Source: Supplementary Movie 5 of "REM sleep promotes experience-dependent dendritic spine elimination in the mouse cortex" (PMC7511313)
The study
The authors use two-photon imaging in 1-month-old mice to ask whether sleep, and which sleep stage, plays a part in how experience changes dendritic spines and neuronal activity in visual and frontal association cortex.

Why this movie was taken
It compares dendritic calcium activity in different brain states. Apical tuft dendrites of layer 5 pyramidal neurons in primary visual cortex (V1) express the calcium sensor GCaMP6s (greyscale, brighter when calcium rises). The mouse is head-restrained and imaged through a thinned-skull window, about 60 µm below the brain surface; state is scored from EEG/EMG. One panel shows quiet awake, NREM sleep and REM sleep, about 40 s each, with the state printed top left. The three white circles mark small bright structures used as references to check that the focal plane stays the same. Imaging was at about 1 Hz; the printed clock runs from 00:00 to 01:55 (apparently min:s, across the joined segments). Scale bar 10 µm.

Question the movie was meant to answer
Does calcium activity in these tuft dendrites differ between brain states, and if so in how often, how strongly, how long and over what length of dendrite?

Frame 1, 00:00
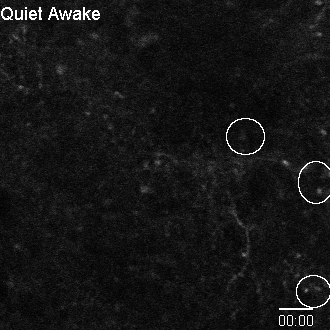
The tissue is layer 1 of mouse visual cortex, where layer 5 pyramidal neurons, whose cell bodies lie hundreds of micrometres deeper, spread the thin branches of their apical tufts. In other work, these branches receive long-range feedback and higher-order thalamic input on their spines. When clustered input opens enough NMDA receptors and voltage-gated calcium channels, a branch can fire a regenerative dendritic spike, sometimes aided by action potentials propagating back from the soma. Dendrite-targeting inhibition, notably from somatostatin interneurons, and neuromodulators set how easily this happens, and both change between waking, NREM and REM sleep. GCaMP6s reports the resulting calcium entry, although its slow decay and the roughly 1 Hz sampling merge rapid spikes into one transient. The experiment asks whether brain state changes how often, how strongly and how far along the branches calcium rises.

The mouse is now quietly awake and the tufts are mostly near resting calcium: only a thin, winding branch and a few faint stretches stand out, with scattered puncta that are probably spines, swellings or branches crossing the focal plane. Resting GCaMP6s is dim, so many silent dendrites are probably present but unseen. One frame cannot show whether the visible branch is weakly active or simply expresses more sensor.

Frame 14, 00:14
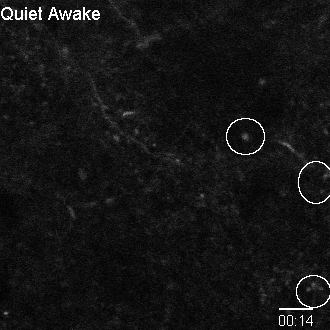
During quiet wakefulness, calcium rises in different tuft branches at different times rather than across the whole field together. The winding branch seen at the start has faded by 00:02 and stays dim while nearby puncta remain visible, so it was probably active rather than simply rich in sensor. The first strong event follows at 00:03, when a branched dendrite beside the lowest reference lights; it is dimmer at 00:04 and gone by 00:05. Other processes then brighten in the central field at 00:09 and along thin dendrites crossing the upper left at 00:12 and 00:14, some for roughly 30–40 µm. A small pair of segments on the left appears at 00:06, peaks at 00:08 and fades slowly to 00:14, longer than one brief spike would usually explain, so calcium entry there was probably repeated or sustained.

The staggered timing fits branch-specific dendritic spikes or different parent neurons firing in turn. In awake mouse V1, layer 5 tuft transients are mostly widespread and correlated through one tuft (PMC6974354), which favours different neurons, but without the somata this cannot be settled. One reference punctum also varies in brightness, so slight focal shifts may contribute to the weakest changes.

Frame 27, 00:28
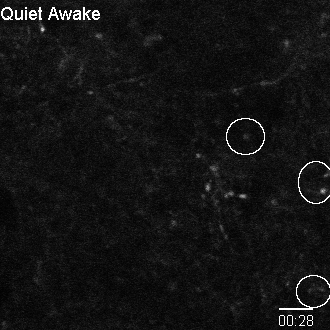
Tuft calcium now rises in several branches at nearly the same time, so the staggered pattern described earlier is not the only mode of quiet wakefulness. Activity is sparse at first: beaded processes in the central field light at 00:18, and at 00:21 one thin, unbranched dendrite carries calcium for about 75 µm across the lower left, halving within a second. One short segment appears at 00:24. By 00:26 two branches in the upper field, one on the lower left and a beaded central group are bright together, 20–50 µm each. Such lengths mean calcium entered along the shaft, as expected from dendritic spikes or backpropagating action potentials.

The branches could share one parent neuron, or several neurons could have received common feedback or a brief arousal signal. The upper-left beaded branch and the lower-left one lose about half their signal per second, as expected for a short event decaying through GCaMP6s, while the central puncta outlast them, suggesting further local entry. An isolated upper-right punctum, with no lit shaft, also stays bright from 00:15 to about 00:21, so sustained point-like signals occur in waking. The reference puncta hold position, making a focal shift an unlikely main cause.

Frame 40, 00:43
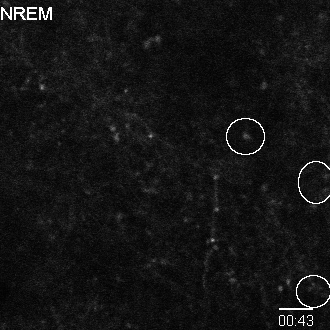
Late waking brings the strongest activity of this state, with calcium rising in one set of branches after another. The same upper-left beaded branch and central beaded process that fired at 00:26 light again at 00:31, then several crossing dendrites at 00:32–00:33, and by 00:35 a different process nearly 50 µm long, a short central segment and a thicker upper-right dendrite. These extended shaft signals suggest dendritic spikes or backpropagating action potentials, probably from several neurons or recruited by shared input. Most have already faded by 00:37, before the state label changes.

In the first NREM seconds, branches still activate, but faintly. An upper-left branch with one bright punctum is lit from 00:38 to 00:42, a curved lower-left branch at 00:38, a faint lower diagonal about 35 µm long at 00:41, and a beaded branch of similar length at 00:43. Lower neuromodulatory drive and synchronized silent periods, known from other NREM work, could weaken tuft spikes. The segments are joined, so the transition is unseen, and the constant upper structure becomes abruptly sharper at 00:38, so the plane may have moved slightly. A few seconds cannot establish a state difference.

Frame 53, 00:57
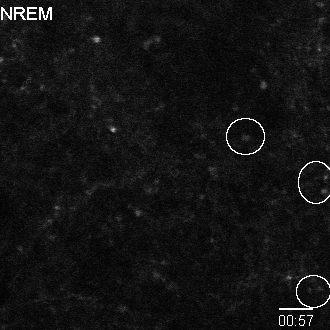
In NREM, the tufts stay calcium-active, mostly through faint or point-like signals, but one coordinated event stands out. The beaded branch lit at 00:43 has nearly vanished by 00:45, as expected once calcium is cleared and GCaMP6s decays. The curved lower-left branch seen at 00:38 is lit again from 00:47, and at 00:52 it brightens over about 25 µm together with a punctum beside it, a short segment left of centre and a faint vertical process in the upper left. All are weaker or gone by 00:54. The short segment is about as bright as waking branches, but the lit lengths are smaller. In rats, spindle-rich NREM synchronizes calcium across populations of cortical dendrites (PMC5612962), so a spindle might cause such an event, though no EEG is shown here.

The upper-right punctum that was bright in waking flares at 00:47 and decays over about 10 s, and another, left of centre, brightens at 00:54, with no lit shaft around either. These may be spines admitting calcium without a branch spike, or dendrites crossing the plane steeply. Low acetylcholine could make branch spikes rarer; stronger dendritic inhibition is less likely, because somatostatin cells were less active in slow-wave sleep than in waking (PMC5605564).

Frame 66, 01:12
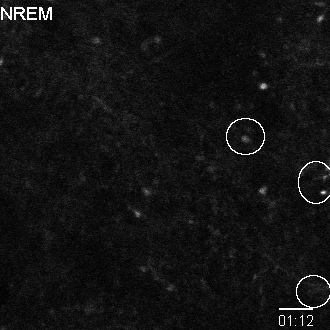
NREM tuft activity stays sparse and small-scale: calcium rises mainly in isolated puncta, and shaft signals are faint. The faint left process is gone by 00:59, and the left-of-centre punctum fades over the next few seconds. A short pair of puncta near the lower reference lights at 01:00–01:05, fades, and returns briefly at 01:08. A dim lower-central process about 20 µm long accompanies it at 01:04–01:05, and a thin, curved upper-right process stays weakly lit from about 01:02 to 01:08, so branch-wide entry still occurs and can persist, only weakly.

Other sites hold calcium longer. The upper-right punctum that decayed earlier brightens again by 00:59 and stays lit through 01:12, while a new one right of centre persists from 01:07. GCaMP6s decay alone would hardly sustain this, so input or spiking probably recurs there, in spines or in dendrites crossing the plane steeply. The upper-right site had done the same in waking, so such signals are not peculiar to NREM. The middle reference also brightens from 01:00 and the upper one fluctuates. Their positions hold, but a slight axial shift could contribute to the persistent puncta.

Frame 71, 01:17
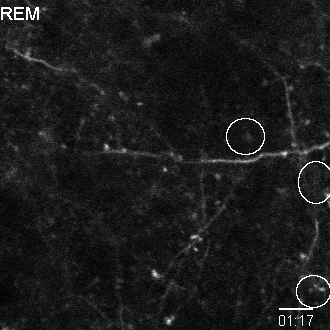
In the first REM frame, calcium is high along whole branches rather than in isolated puncta, and the lit area is about six times that of the last NREM frame. A continuous process spans nearly 70 µm, while an upper-left branch, a vertical one meeting or crossing the long process, a diagonal lower-central one and a short one at lower right glow with it. Such lengths suggest dendritic spikes or backpropagating action potentials, possibly in one tuft or several co-driven neurons. In other work, acetylcholine is highest and somatostatin cells least active in REM, which would release tufts, whereas pyramidal cell bodies are least active too (PMC5605564). That mix would favour locally generated spikes, but cell bodies are not seen here.

NREM's last seconds held only weak activity: a thin, vertical lower-right process up to about 40 µm long lit at 01:13–01:14 and faded by 01:16, as a central punctum pair brightened.

The segments are joined, so this onset was not seen. The diffuse background also rises about 40%, from unresolved active neuropil or a small imaging change. The upper-right NREM punctum is missing and the constant upper structure sharpens, so a slight plane shift may change which dendrites are visible.

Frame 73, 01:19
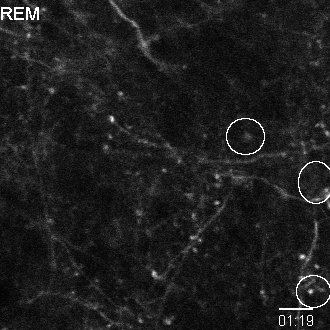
REM activity now passes from one set of branches to another, so the first REM frame was not an isolated event. The long process loses about 40% and then half of its signal per step through 01:19, as expected when calcium is cleared and GCaMP6s decays, and the vertical branch near its right end fades somewhat faster, which suggests a separate dendrite or a shorter local event. Meanwhile a forked lower-left dendrite lights for about 45 µm at 01:18, along with a vertical lower-right process. By 01:19 a thicker upper branch is bright for over 25 µm, and a process below the long one, faint at 01:18, has strengthened.

These extended shaft signals suggest successive dendritic spikes or backpropagating action potentials, probably in several neurons or subtrees. The short lower-right branch stays lit, so entry there may recur. The diagonal lower-central dendrite dips at 01:18 and returns; because the lower reference's puncta also change, small axial shifts could contribute to the quickest appearances and losses.

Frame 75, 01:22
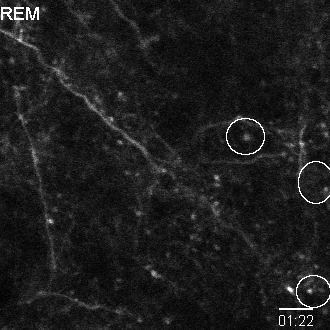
REM activity moves on to a new set of dendrites, and one branch now carries calcium along its shaft for about 60 µm. This diagonal upper-left dendrite was essentially dark at 01:20, yet is lit along its whole length by 01:22, with a fainter stretch beyond it that may be its continuation. Calcium filling so much shaft within one sampling step is too fast for diffusion from a single site. It suggests a propagating dendritic spike or backpropagating action potentials, but the direction of spread cannot be resolved.

A vertical left dendrite, faint at 01:19, brightens over about 50 µm by 01:20 and stays lit with the lower-left branch, so entry there is probably repeated or prolonged. The thick upper branch fades gradually, consistent with calcium clearance and sensor decay. A short vertical process on the right lights at 01:20; it runs about 4 µm from the vertical branch of 01:17, which stays dark, so a neighbouring dendrite has joined rather than the first one firing again. A slight axial shift may contribute where signals swap abruptly at 01:20, since the upper reference brightens then, although the references hold position.

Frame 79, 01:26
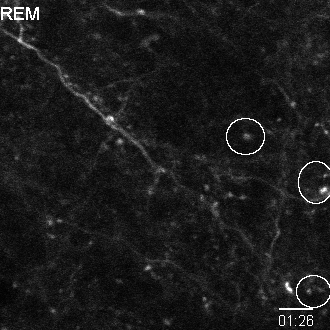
In REM, one dendrite now holds calcium high along about 65 µm of shaft for several seconds while activity around it turns over. The upper-left diagonal stays bright from 01:22 to 01:26, longer than a single brief spike would readily explain, because neighbouring branches lose roughly half their signal each second; dendritic spikes or bursts of backpropagating action potentials therefore probably recur there. Where it appears to fork, a short side branch and the lower-right continuation are lit but fainter; entry may weaken past the branch point, or they may simply leave the plane. A punctum on the shaft also brightens at 01:26, possibly a spine adding local input.

A lower-left process about 40 µm long lights at 01:23 and fades by 01:25, while the right vertical branch holds until 01:24 and then dims. At 01:26 a top branch brightens and two meeting or crossing lower-right processes appear, each about 25 µm long.

The left vertical dendrite halves by 01:23 and again by 01:24, in keeping with calcium clearance and sensor decay after its event. The middle reference brightens later, so small axial shifts may still add to the turnover.

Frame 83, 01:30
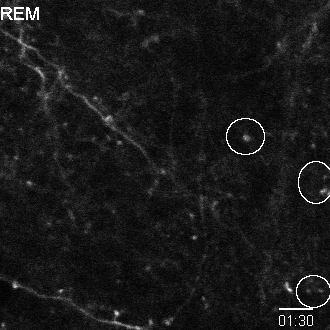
REM activity recruits several long branches almost together, then passes to others within seconds. By 01:27, calcium rises along a lower dendrite for about 70 µm and in two lower-right dendrites that cross or meet. Widespread entry within about a second suggests dendritic spikes or backpropagating action potentials in one tuft or several co-driven neurons. The vertical lower-right dendrite stays lit into 01:28, over nearly 70 µm, while its partner and the lower dendrite dim.

The bottom-left dendrite that fired at 01:23 is recruited again: it has decayed almost to baseline by 01:27, reappears at 01:28, and is bright for about 45 µm by 01:29–01:30, with bright puncta alongside that are probably spines sharing or adding to the calcium. One branch can thus fire repeatedly within a REM period, about 6 s apart. A descending branch beside the upper-left diagonal also lights. The diagonal is dimming but still active after about 8 s, strengthening the case for repeated entry.

The lower-right dendrites largely vanish by 01:30 as the structure beside the lower reference dims, so a slight axial shift may exaggerate that loss.

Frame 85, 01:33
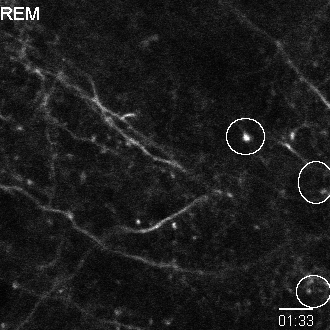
REM activity again spreads across several long dendrites nearly together. By 01:32 two closely spaced, nearly parallel processes along the upper-left diagonal are lit for up to about 60 µm, with a short hooked side process. Their far course departs from the diagonal seen at 01:30, so at least part of this is probably a neighbouring dendrite. The curved left branch that fired in NREM also lights at 01:32 and is halved by 01:33. By 01:33 a winding left-to-central dendrite has calcium along about 70 µm, a central one along about 35 µm and an upper-right one along about 40 µm. All three were essentially dark a second earlier, suggesting near-simultaneous dendritic spikes or backpropagating action potentials, in one tuft or several co-driven neurons. The curved branch meets the winding one at a bend but fired before it, so the two probably only cross.

The bottom-left branch dims steadily, as calcium clearance and sensor decay predict. The upper reference flares while the middle one weakens, so an axial shift may add to the turnover, but the paired dendrites hold their course from 01:32 to 01:33, arguing against a large one in that second.

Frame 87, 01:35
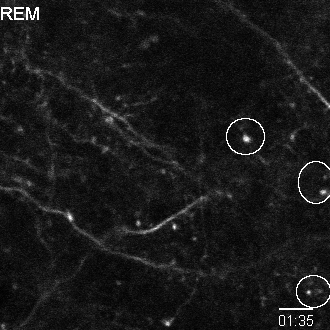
The three dendrites recruited together at 01:33 now hold their calcium together: the winding left-to-central, central and upper-right branches all stay bright along their shafts through 01:35. Branches nearby lose roughly half their signal per second after brief events, so these are probably still firing, or slow NMDA-receptor currents are prolonging entry. Their shared timing strengthens the case for one tuft or common drive, but does not decide between them. A spot at the winding branch's bend brightens by about half after 01:33 while its shaft does not. It lies where the curved left branch crosses and where a left-hand segment glowed by itself early in waking, so it may belong to that other process, or be a spine or swelling with extra local entry.

The paired diagonal dendrites meanwhile decline, the lower strand more than the upper, as expected if two separate dendrites clear calcium after different events. The hooked side process has almost faded. A faint process about 15 µm long, ending in a bright punctum, appears at lower centre. The middle reference brightens by 01:35, so a small axial shift may exaggerate some of these changes.

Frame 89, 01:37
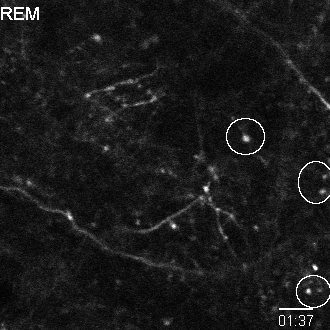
Another dendrite joins at the right end of the central REM dendrite, which now begins to dim. Several puncta light there by 01:36, and two thin branches extending from them become clearer by 01:37, each about 10–15 µm long. Their beads and course match the central beaded process that fired in waking at 00:26 and 00:31, when the central dendrite was dark, so this is a separate spiny branch crossing there rather than delayed spread from the central dendrite. Two thin processes, about 20 and 10 µm long, brighten in the upper left at 01:37; the longer is the beaded branch that fired with the central one in waking. The two branches again act together, as expected of one tuft or shared input. Neither had been clearly lit in the NREM segment.

The winding and upper-right branches stay lit with little change, rising and holding in parallel, so entry there probably recurs in one neuron or under common drive. The paired diagonal dendrites are almost gone, and faint lower-left branches vanish together as the middle reference changes, so a small axial shift probably contributes to some of this exchange.

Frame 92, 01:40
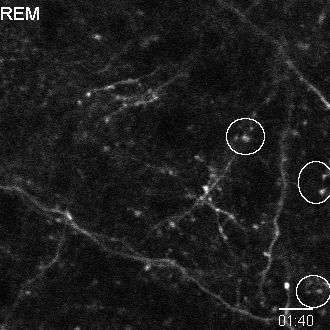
REM activity recruits earlier dendrites again while the winding one stays active for about 7 s, strengthening the case for recurrent entry. By 01:38 the curved left branch lights for about 35 µm from the bend. It fired without the winding dendrite in NREM and at 01:32, so it is more likely a separate dendrite crossing there than a daughter branch.

On the right, the descending dendrite of 01:27, recognizable by the same bright spine, is faint at 01:38, strengthens at 01:39 and holds along about 60 µm. The lower dendrite that lit with it at 01:27 returns in the same seconds, from 01:39, and forms the second strand beside the winding branch. Two dendrites firing together twice, about 12 s apart, suggests one tuft or a shared input, through dendritic spikes or backpropagating action potentials. The bright spine may share the shaft's calcium or add synaptic entry.

The central dendrite fades by 01:39 while the beaded cluster persists, as expected of separate branches. A straighter process crosses the cluster at 01:40. The upper and lower references change, so axial shift may contribute to these appearances.

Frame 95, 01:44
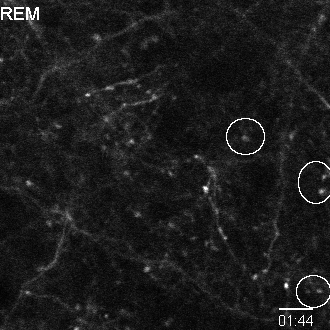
The large REM events are now subsiding while thinner branches keep their calcium. The winding dendrite holds through 01:40, about 8 s, then falls progressively along its whole length to under half by 01:44, as expected if repeated spiking has stopped and calcium clearance and GCaMP6s decay take over. The upper-right dendrite, which rose with it, falls with it, and the descending right and lower dendrites drop by half at 01:43.

The curved left branch at the winding dendrite's bend instead reaches its brightest at 01:44, and a faint 15 µm prong appears near its far end at 01:43. Its opposite course fits a separate dendrite crossing there, as its earlier solo activity suggested, better than a daughter branch sustaining its own entry. In the beaded cluster, the right-hand thin branch fades while the left one persists within a process nearly 30 µm long, so these too behave as different branches rather than spines of one.

A new upper-left branch lights for about 50 µm at 01:44, so recruitment continues. The upper reference dims and the descending dendrite's lower end changes course, so an axial shift may exaggerate these exchanges.

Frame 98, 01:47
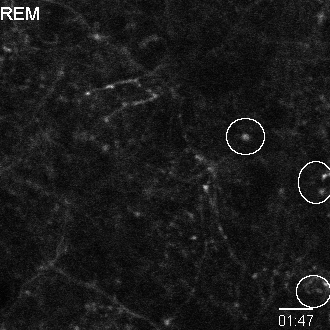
REM activity is still recruiting dendrites, but the new signals are fainter and briefer, so the decline of the large events continues. By 01:45 the winding dendrite and the descending right one have largely faded. A diagonal process then lights through the beaded cluster for about 35 µm, loses about half its signal by 01:46, and a flatter one appears across it, which has dimmed by 01:47. Signal along such lengths fits dendritic spikes or backpropagating action potentials in two neighbouring dendrites, and the fall is no faster than other branches show here. The references change too, so an axial shift may still contribute.

By 01:47 thin processes below the cluster and long upper-left and lower-left branches, each about 35 µm, appear faintly, while the curved left branch dims. The two thin beaded processes left of the cluster instead stay bright and in place, about 10 s after brightening. The longer one peaked at the same level in two waking events that decayed within 2–3 s, and was dark throughout the NREM segment, so this is recurrent or prolonged entry rather than a high resting signal.

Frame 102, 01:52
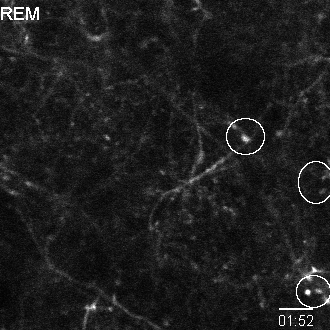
REM activity rebounds briefly in a different set of dendrites, though far less shaft is lit than at 01:39–01:42. A central dendrite, on the course of the flat process seen at 01:46, stays faint through 01:50 and then brightens about threefold by 01:52, over about 35 µm including its curved left end. A vertical branch meeting or crossing it, already rising at 01:50, brightens over about 20 µm. The rise within one sampling step suggests dendritic spikes or backpropagating action potentials, in one tuft or two co-driven neurons.

Two roughly parallel diagonals, about 50 and 30 µm long, appear only at 01:48, and the lower-left branch dims by half at 01:50 and returns by 01:52. Such quick reversals probably include axial movement. The two beaded processes fade from 01:48, leaving only a faint trace of the upper one by 01:52, at the rate expected when repeated entry stops, unless they left focus.

At 01:52 the lower reference and its neighbour flare, the upper brightens and the middle dims. Local calcium entry or a slight tilt could explain this.

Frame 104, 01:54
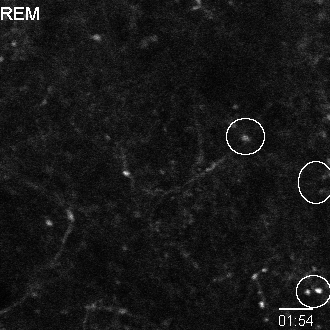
Calcium is falling again in the large REM dendrites, and lit shaft is nearing its lowest level of the segment. The central dendrite loses half its signal by 01:53 and then holds, while its vertical partner dims steadily, as calcium clearance and GCaMP6s decay predict; the long lower-left branch largely disappears.

A small group seen in NREM lights again at 01:54: the curved left branch, the punctum beside it and a short segment left of centre with its bright spot, the same three that rose together at 00:52. The winding dendrite is dark, which confirms that the curved branch is active independently of it. Their joint return in another state suggests one tuft or a shared input.

A thin lower-right process shows three bright beads by 01:53, and its faint connecting shaft is clearer at 01:54. The beads may be active spines or dendritic swellings, or axonal boutons if labelled axons are present. The lower reference's two puncta swap in brightness, and the central dendrite's left end follows a flatter course, so an axial shift probably contributes to some of these appearances.

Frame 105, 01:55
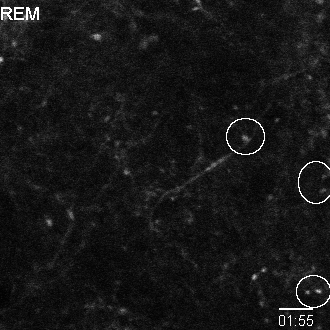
The movie ends with REM activity at a low ebb: the central dendrite is still calcium-loaded, but most thinner processes around it lose signal. It is lit for about 33 µm, roughly 40% more strongly than at 01:54, and its left end again follows the curved course seen at 01:52. The dip at 01:53–01:54 was therefore probably partly a focal shift as well as calcium clearance, although a fresh spike could also have raised the signal.

The curved left branch and the short segment left of centre both fall by about 40%, the pace of ordinary calcium clearance and sensor decay, and the lower-left branch disappears. The lowest of the three beads fades while the upper two persist, which could mean separate entry at each spine or bouton, or a tilted process leaving focus. A faint branch about 13 µm long appears at upper right.

Overall, REM here shows longer and more sustained shaft signals than NREM, consistent with more frequent or prolonged dendritic or backpropagating spikes, but only quantification across mice could establish that.

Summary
Layer 5 pyramidal neurons receive feedback and thalamic input on apical tufts in layer 1. Tuft calcium rises through NMDA receptors and voltage-gated channels, during local synaptic input, dendritic spikes or backpropagating action potentials.

In quiet waking, branches activated singly at first (00:03, 00:21), then several together (00:26, 00:31–00:35). In NREM (from 00:38), shaft signals were mostly faint and short, with one small coordinated event (00:52), and calcium rose mainly in isolated puncta. In REM (from 01:17), long shafts lit in successive sets: the upper-left diagonal (01:22–01:30), the bottom-left branch (01:23 and 01:29–01:30), the winding and upper-right dendrites together (01:33 to about 01:43), and the descending and lower dendrites together (01:27 and 01:39–01:42). Activity then declined, with a brief rebound at 01:52.

In other work, acetylcholine is highest and somatostatin cells least active in REM, while pyramidal somata are also quiet (PMC5605564); that could favour locally generated tuft spikes, but none of this was measured here. Small axial shifts probably exaggerated some exchanges.

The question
Partly. In this field, tuft calcium does differ between states. Clearly lit shaft averaged about 137 µm per frame in REM and was present in every frame, about 9 µm in waking (14 of 35 frames, mostly 00:26–00:36), and about 1 µm in NREM (1 of 35; fainter NREM shafts fell below this threshold). REM branches were commonly 35–70 µm long and some stayed high for 8–10 s, although brief events lost roughly half their signal per second. Waking events were mostly short, but could be long (about 75 µm at 00:21). NREM shafts were the weakest, mostly under 40 µm. The matching movie from frontal association cortex also shows much more lit area in REM than in waking or NREM.

These are estimates from one field and one joined segment of about 40 s per state. REM's diffuse background is about 40% higher, and slight focal steps at the joins add uncertainty, so generality needs ΔF/F quantification across dendrites, episodes and mice.

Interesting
1. One branch can be compared across states. The upper-left beaded branch peaked similarly in two brief waking events (00:26, 00:31), stayed dark in NREM, and held that level for about 10 s in REM (01:37–01:47). REM may prolong or repeat entry rather than enlarge each event, although the sensor could mask larger peaks. Confidence: moderate for the pattern, low for the cause. Test: faster indicators or voltage imaging of tuft and soma across states.

2. The same partners lit together more than once: the upper-left and central beaded branches in waking and REM, the descending and lower dendrites at 01:27 and 01:39, and the curved left branch with a nearby punctum and short segment in NREM (00:52) and REM (01:54). They may share a neuron or an input; in awake V1, one tuft's transients are mostly correlated (PMC6974354). Confidence: moderate for recurrence, low for the cause. Test: sparse labelling with traced tufts and volumetric imaging.

3. Isolated puncta are not peculiar to NREM. The upper-right one stayed bright without a lit shaft in waking (00:15–00:21) as well as NREM (00:59–01:16), and was absent in REM. NREM may differ by losing branch-wide spikes while local input continues; steeply crossing dendrites or axial drift could look alike. Confidence: low to moderate. Test: fast z-stacks with a structural marker and glutamate imaging.

